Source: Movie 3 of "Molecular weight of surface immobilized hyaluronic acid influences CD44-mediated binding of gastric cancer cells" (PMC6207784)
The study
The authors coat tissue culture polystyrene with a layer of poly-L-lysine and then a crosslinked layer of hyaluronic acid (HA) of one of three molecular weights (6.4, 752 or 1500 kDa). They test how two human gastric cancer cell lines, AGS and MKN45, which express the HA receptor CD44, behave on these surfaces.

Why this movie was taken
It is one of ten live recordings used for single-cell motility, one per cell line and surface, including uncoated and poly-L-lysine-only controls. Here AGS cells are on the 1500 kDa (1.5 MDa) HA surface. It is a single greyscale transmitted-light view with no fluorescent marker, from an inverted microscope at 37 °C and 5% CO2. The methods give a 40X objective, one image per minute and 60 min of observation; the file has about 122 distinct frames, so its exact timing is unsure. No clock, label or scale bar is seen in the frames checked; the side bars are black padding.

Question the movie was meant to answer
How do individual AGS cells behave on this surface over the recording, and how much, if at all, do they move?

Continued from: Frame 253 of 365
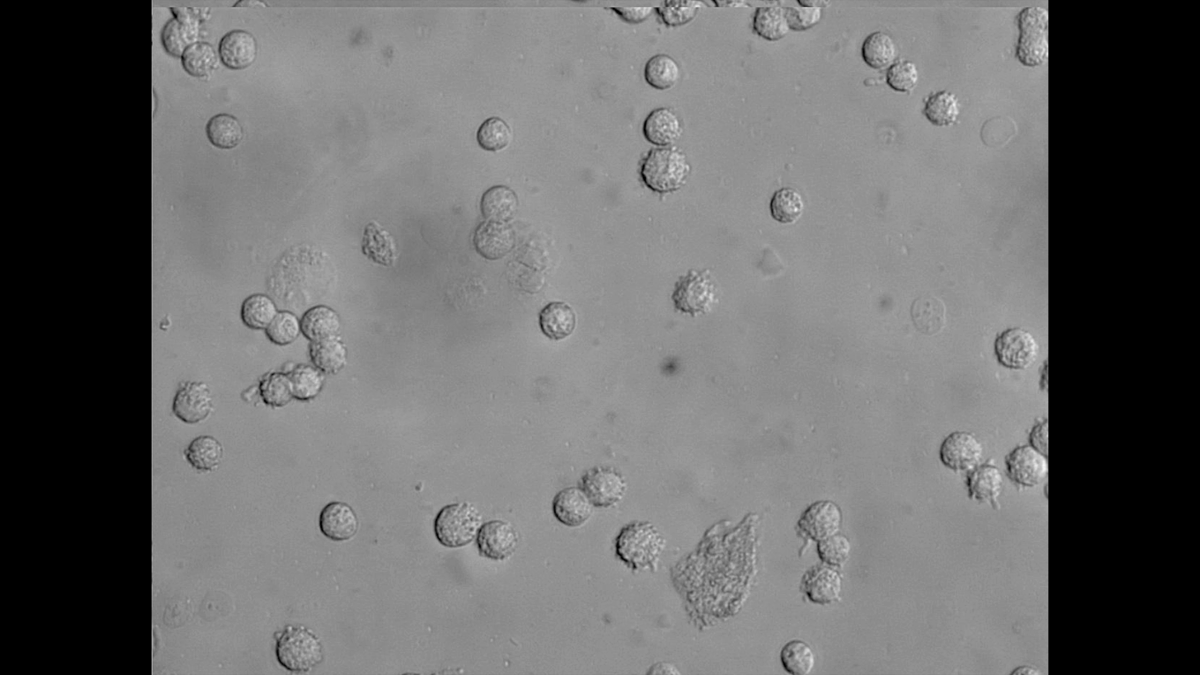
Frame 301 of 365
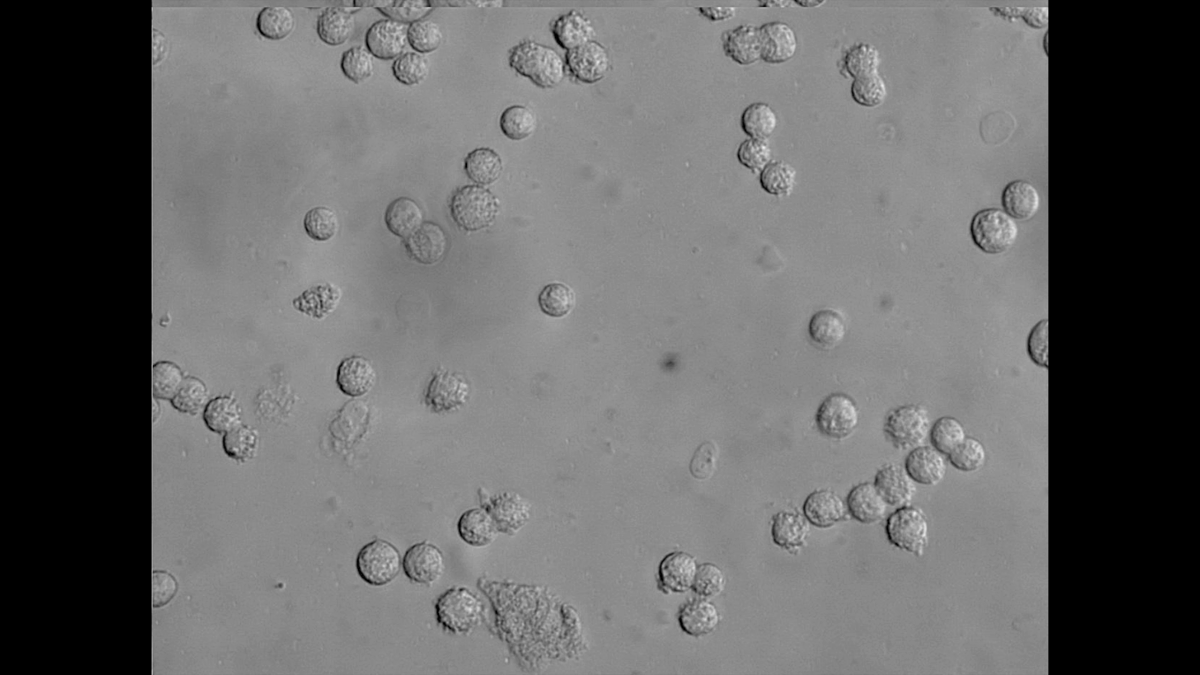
The AGS cells are still being carried, as the slow leftward slide from the last interval becomes a strong surge. It peaks about halfway, then dies away into movement toward the lower edge, with a slight rightward reversal. Many cells travel five to six diameters and a vesicle-like remnant about seven, while the triangular debris stays fixed, so shifting medium currents still explain this best.

Resistance differs: the central pair moves only two to three diameters while pivoting. The small cell that was above it now travels about five, so its earlier drag was not lasting. A pair in the lower left also lags well behind a nearby lone sphere, either from weak HA contact or from uneven flow.

Flow keeps making contacts. A separate cell closes up with the upper-right pair to form a three-cell chain, and a longer chain enters from the right and bends without scattering. The large knobbly cell stays joined to its sphere, suggesting real cell–cell adhesion. The jagged sheet rotates as it drifts, supporting detached debris. No recognisable cell has spread.

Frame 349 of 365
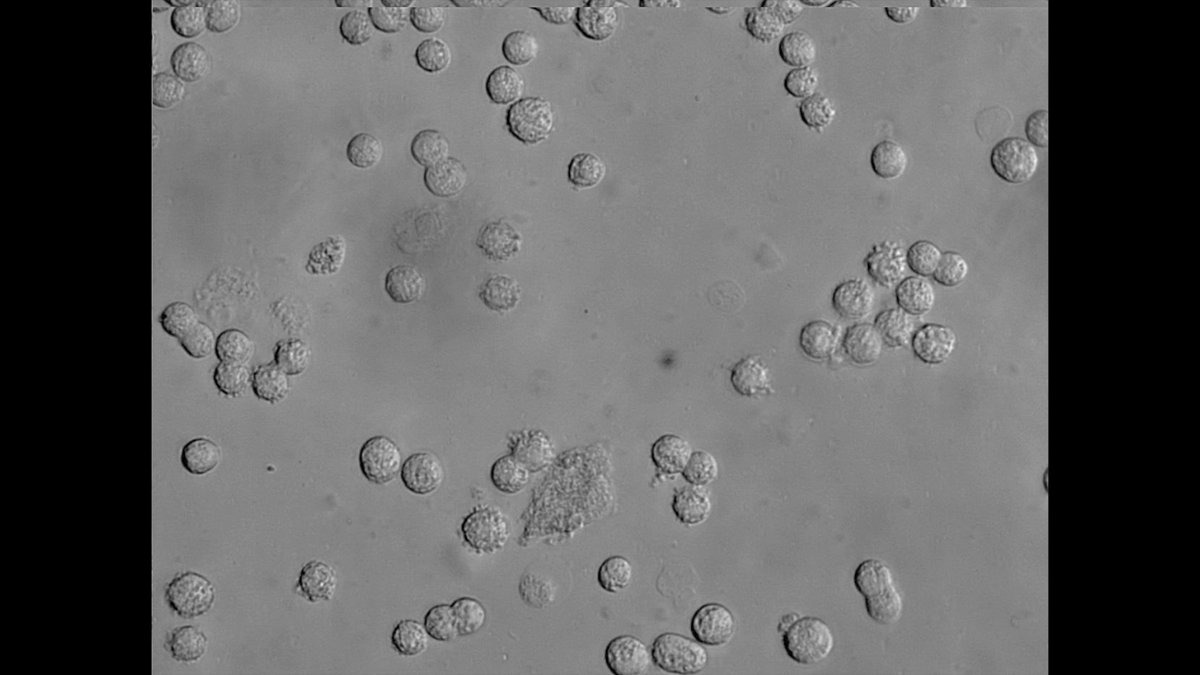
The AGS cells are still being carried. After a slow start mostly toward the right, they swing toward the upper edge, and the last part is fast in many places. The right-hand cluster travels about four diameters and lower-left pairs two to three. A lysed remnant near the left goes about five, outpacing the intact sphere beside it, so uneven medium flow still explains the motion better than crawling.

Flow also remodels groups. The right-hand chain folds into a compact cluster and gains a nearby sphere, while the ragged cell near its end drops back until about one diameter of open space separates them, so that contact was weak or never formed. The sphere joined to the large knobbly cell meets another, making a row of three.

One cluster cell shows rounded knobs that are later lost from its outline, probably reversible blebs, though clinging vesicles are possible. A peanut-shaped body entering from below could be a dividing cell or a tight pair. No recognisable cell has spread.

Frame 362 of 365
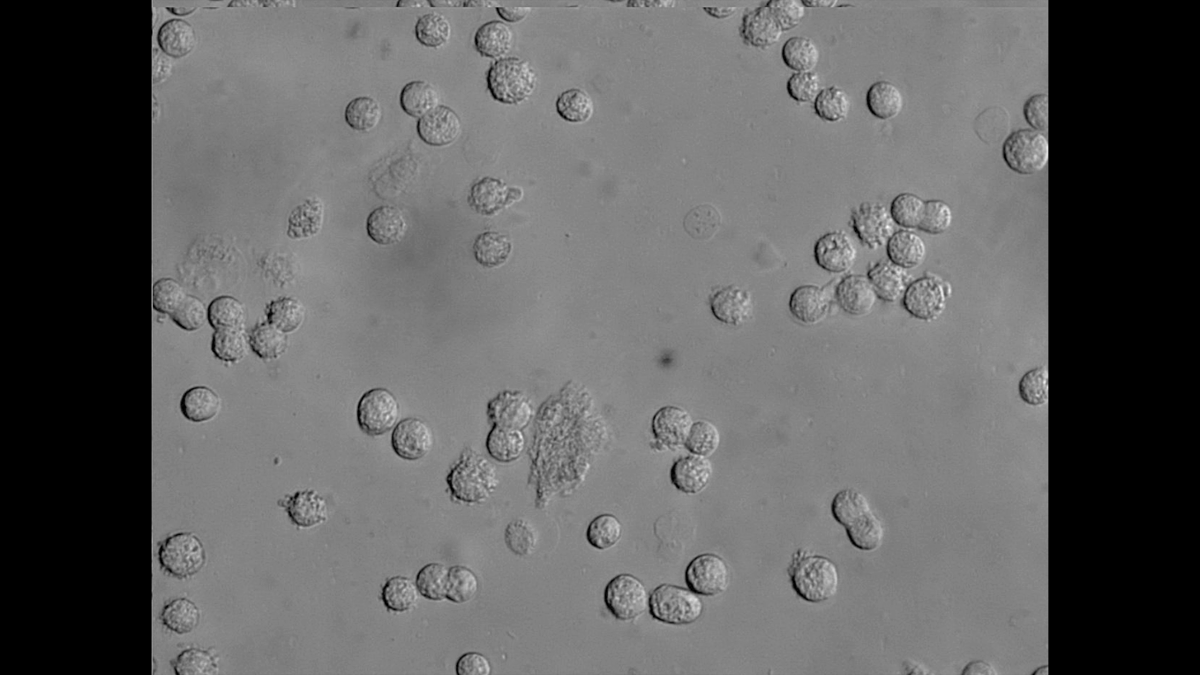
Medium flow still carries the AGS cells, now steadily toward the upper edge, and nothing here needs crawling. Most lower and central cells travel about one to one and a half diameters, and the lysed remnants and jagged sheet keep pace with them. The lone ragged cell left of the right-hand cluster goes nearly two diameters. By contrast, the top of the upper-right chain does not rise, and its lowest cell only swings sideways, although a lone sphere two to three diameters away climbs more than one and a half. This suggests a weak local hold, perhaps CD44–HA, but cells near the upper edge move more slowly in general, so uneven flow may contribute. The pale outline farther right cannot settle this: it has stayed stuck in place since it was the folded debris beside the original upper-right pair.

The knobbly cell's row of three and the right-hand cluster stay together, so cell–cell bonds still outlast hold on the layer. The frilled pair beside the sheet pivots with its two cells still in contact.

A ragged upper-central cell gains a rounded knob that persists, probably a bleb, although rolling could have exposed it. The peanut-shaped body's lobes have not separated further, so division remains unproven. So near the end, cells on this HA remain round and move mainly as cargo.

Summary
AGS cells on the 1500 kDa HA layer stayed round and moved as cargo. The file holds 61 different images, each shown for about six frames; at the stated one per minute this is the full 60 min. At frame 1 the few cells in view were mostly smooth spheres; others then settled or were carried in, crowding the field by frame 362. Many surfaces became knobbly by frame 91, suggesting active cortices, but no recognisable cell flattened or kept a leading edge. Nearly all cells drifted together, downward at first, then with repeated reversals, for example rightward at 164–169, upward at 205–253 and downward late in 253–301. Surges carried many cells five to six diameters in about eight minutes, and lysed remnants kept pace or went farther, while debris on the layer shifted by under one diameter in the whole hour. Medium currents therefore explain most movement. Some cells lagged, notably the central pair, but eventually yielded, so any CD44–HA grip was weak. Cell–cell contacts held better: the left cluster bent and refolded (91–253), and collisions built new groups (253–349).

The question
The movie clearly shows that individual AGS cells remain round and are displaced by many cell diameters (compare 1, 91, 253 and 362). It shows no convincing crawling: directions change together, remnants travel with the cells, and tracked debris rules out stage drift as the main cause. The small central cell's brief movement against the others (121–151) is the only hint of self-propulsion; it did not continue and could be an eddy. Tracked speed here would largely measure flow, and slow crawling beneath it cannot be excluded.

The companion AGS movies sharpen this. Cells there also stayed mostly round for the hour, including on uncoated plastic and poly-L-lysine, so lack of spreading is not special to this HA. But seven cells tracked on each of the 6.4 and 752 kDa layers moved no more than about half a diameter in the last 44 min. On 752 kDa a ghost crossed about 13 diameters in ten minutes past cells that stayed put, so currents existed there and round cells held against them. The cargo behaviour here therefore suggests a weaker hold on 1500 kDa HA. This is one field per surface with flow unmeasured, so the link to molecular weight, or to CD44, is not proven.

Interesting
First, round cells can be held or loose. Intact cells resist a passing current on 752 kDa HA but mostly yield on 1500 kDa, with only lags such as the central pair (91–301) and the upper-right chain (349–362). In other work lymphocytes roll on HA-coated plates through CD44 (PMC4330908), so a weak, yielding drag is plausible for CD44–HA. I am fairly confident of the contrast between these fields, unsure of its cause. Matched shear in a flow chamber, with CD44 blocking or hyaluronidase, would test it.

Second, cell–cell contacts outlast substrate grip, yet bend like hinges (91–253). I am confident of this behaviour but not of the molecules. E-cadherin is an unlikely main bond, because AGS cells are reported to lack it or express it barely detectably (PMC4794652, PMC2362351); another adhesion molecule, or HA bridging CD44 on neighbouring cells, is possible. Calcium chelation, CD44 blocking or hyaluronidase could separate these.

Third, cortices roughen without spreading (1 versus 91; central pair's projection, 164–205), although focus contributes. Knobbly cells also appear on the other surfaces, so this is probably a general feature of freshly seeded cells. Some bodies are lysed: the first granular remnant already lacked a sharp outline when it arrived by frame 7, and ghosts occur on 752 kDa HA too, so handling damage is more likely than a toxic effect of this layer. Propidium iodide and annexin V from seeding onward would test this.

